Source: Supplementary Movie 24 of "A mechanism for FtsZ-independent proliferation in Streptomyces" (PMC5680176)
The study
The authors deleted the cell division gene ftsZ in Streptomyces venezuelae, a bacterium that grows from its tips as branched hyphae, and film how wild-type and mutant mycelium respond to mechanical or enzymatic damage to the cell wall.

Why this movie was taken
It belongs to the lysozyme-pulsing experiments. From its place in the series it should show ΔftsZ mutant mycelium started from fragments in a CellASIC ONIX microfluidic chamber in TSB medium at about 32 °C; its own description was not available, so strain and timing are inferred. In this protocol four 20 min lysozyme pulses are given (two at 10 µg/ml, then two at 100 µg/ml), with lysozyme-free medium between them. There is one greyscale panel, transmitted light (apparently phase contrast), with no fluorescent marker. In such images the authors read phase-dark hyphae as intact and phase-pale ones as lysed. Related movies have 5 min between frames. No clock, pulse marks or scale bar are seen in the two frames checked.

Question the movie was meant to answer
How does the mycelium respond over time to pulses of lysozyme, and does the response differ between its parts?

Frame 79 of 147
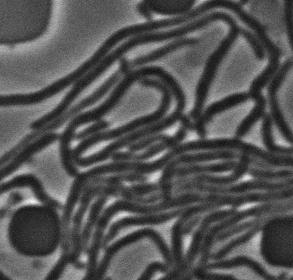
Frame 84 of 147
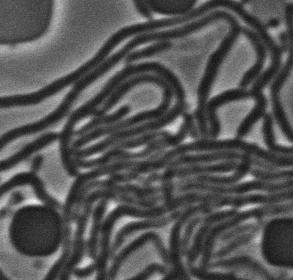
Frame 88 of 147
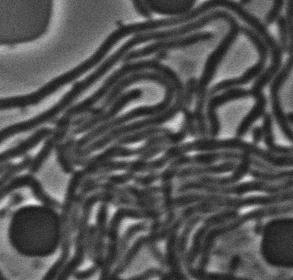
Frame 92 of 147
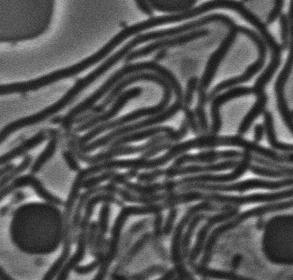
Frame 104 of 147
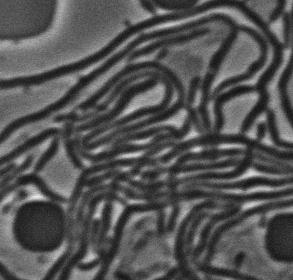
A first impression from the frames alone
A transient pale gap in the shaft appears at nearly the same place as the survivor's later boundary, just before that branch restarts. Seen: the shaft becomes pinched and uneven by frame 88, lacks its dark middle in frames 92-96 above a short dark stump, and looks dark again by frame 101. The inner side branch restarts at about frame 102, and its stable limit later lies at this junction. The notes explain the gap as crowding or focus and do not link it to the survivor. Inference: a local cytoplasmic retraction or small breach could have been sealed here, isolating the branch and letting it recover turgor before the rest failed. Overlap and a focus change at this time remain strong alternatives.

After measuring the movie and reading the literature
A pale gap opens, shifts and closes
In one branch of one Streptomyces mutant colony without cross-walls, a clear gap opened suddenly after growth had stopped, stayed about 45 minutes, probably slipped into the main filament and then disappeared; nothing seen shows that it sealed off the piece that later survived.

The tests that would decide this finding could not be run: no z-stack, no membrane or cytoplasmic marker, 5 min between frames, no marked pulses and no repeat. The claim rests on one gap in one branch of one movie.

Movie 24 shows delta-ftsZ mycelium, without cross-walls, under lysozyme pulses; its description calls it a clear example of survival. The gap itself is real. The shaft is dark at frames 89-90 and pale at 91, one 5-min step, then pale in all nine frames 91-99, near the brightness of open medium and over about 21-32 px. Its sharp lower edge moves up and down. The unevenness at 88 recovers and is separate. Image sharpness improves at 92, after onset. The survivor's tip had already stalled by 88, so the gap follows arrest rather than marking its first moment.

The gap probably moves. At 99 the upper shaft darkens and the base is pale; at 100 base and trunk junction are pale; at 101 a patch lies farther along the trunk; at 102 the junction is pale again; at 103 nothing remains. One plug sliding in a continuous hypha is the simplest reading. Against it, length varies from 24 to 38 px, the patch jumps out and back, traces of paling remain in the shaft, and the frame 101 patch merges with a bright space between hyphae. A second small trunk gap at 95-98 shows that separate events can occur.

The link to survival is weak. The survivor's tip creeps from about 97, while the gap is present, and speeds up at 103-104. Other tips were not tracked. The shaft looks continuous from about 103, and the survivor's limit emerges only at about 115-125. It lies inside the former gap span, which covered about half the shaft, so the match could be chance. A thin seal would be invisible; published cross-membranes can block diffusion.

Among five other movies opened, one (Movie 26) gave a usable null, 0 of 1, with a detector blind to a steady gap. Movie 22 is withdrawn as a null because of how output was filtered.

The source paper reports survivors bounded by a tip and a branch point and proposes retraction and resealing. Its pulsing figures, Fig. 3 and Supplementary Fig. 5b, show no reversible moving gap, nor did six searches. I read this as a probable single case of cytoplasm pulling apart and refilling, not evidence of sealing; cause and mechanism are untested.

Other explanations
1. Shaft dipping under a neighbour or defocus (about 0.12): for, sharpness changes at 92 and there is overlap; against, onset at 91 and a sharp moving stump end. Not excluded without z-stacks.
2. Several independent pale events (about 0.18): for, a second small gap in the trunk, variable length, separated patch at 101; against, order and connection of positions.
3. Bright space between hyphae, gas bubble or debris (about 0.1): for, the frame 101 patch is wider than one hypha and merges with a bright lens, and Movie 25 gives travelling bright detections that appear to be such spaces, so my detector does give this false positive; against, the shaft gap interrupts a hypha visible on both sides.
4. Transient breach sealed at the junction, isolating the survivor (about 0.15, may coexist): for, tip creep from about 97 during the gap and boundary within its span; against, apparent continuity from 103 and the long delay. A thin membrane seal would be invisible.
5. Flow or pressure pulse moving cytoplasm without wall damage: a variant of the main reading, untested.

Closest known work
Nearest opened: PMC5680176 (source). Same movie, branch-point survival, proposed retraction and resealing. Left as new: one reversible, apparently moving gap well before the survivor's boundary appears.
PMC4909990 (opened, passages): FRAP in S. coelicolor; membrane-only barriers impermeable in 77% and permeable in 23% of cases. A possible invisible seal; no such gaps in the passages read.
Search openings only: PMC4990651 (cross-membrane compartments in young hyphae), PMC6279842 (wall-deficient cells under hyperosmotic stress), PMC4844282 (reversible plasmolysis in plants).
Six searches showed no report of a moving gap in Streptomyces hyphae; title and abstract search is shallow.

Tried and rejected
Focus change as sole cause: sharpness rises at 92, after onset. Frame 88 as onset: recovers at 89-90. Gap near the branch base in Fig. 3a at 645 min as a repeat: looks like a nascent branch. Transient detector: finds main-movie events at 99-102 (peaks 53-94) but not the steady gap at 91-98, because its reference is the surrounding frames; it also flags growth and bright spaces. Movie 22 output was limited to frames with fewer than 5 detections and has hits at 89-90 and 123-145 not inspected singly, so I withdraw it as a null. Other tips were not tracked, so whether only the survivor restarted is untested.

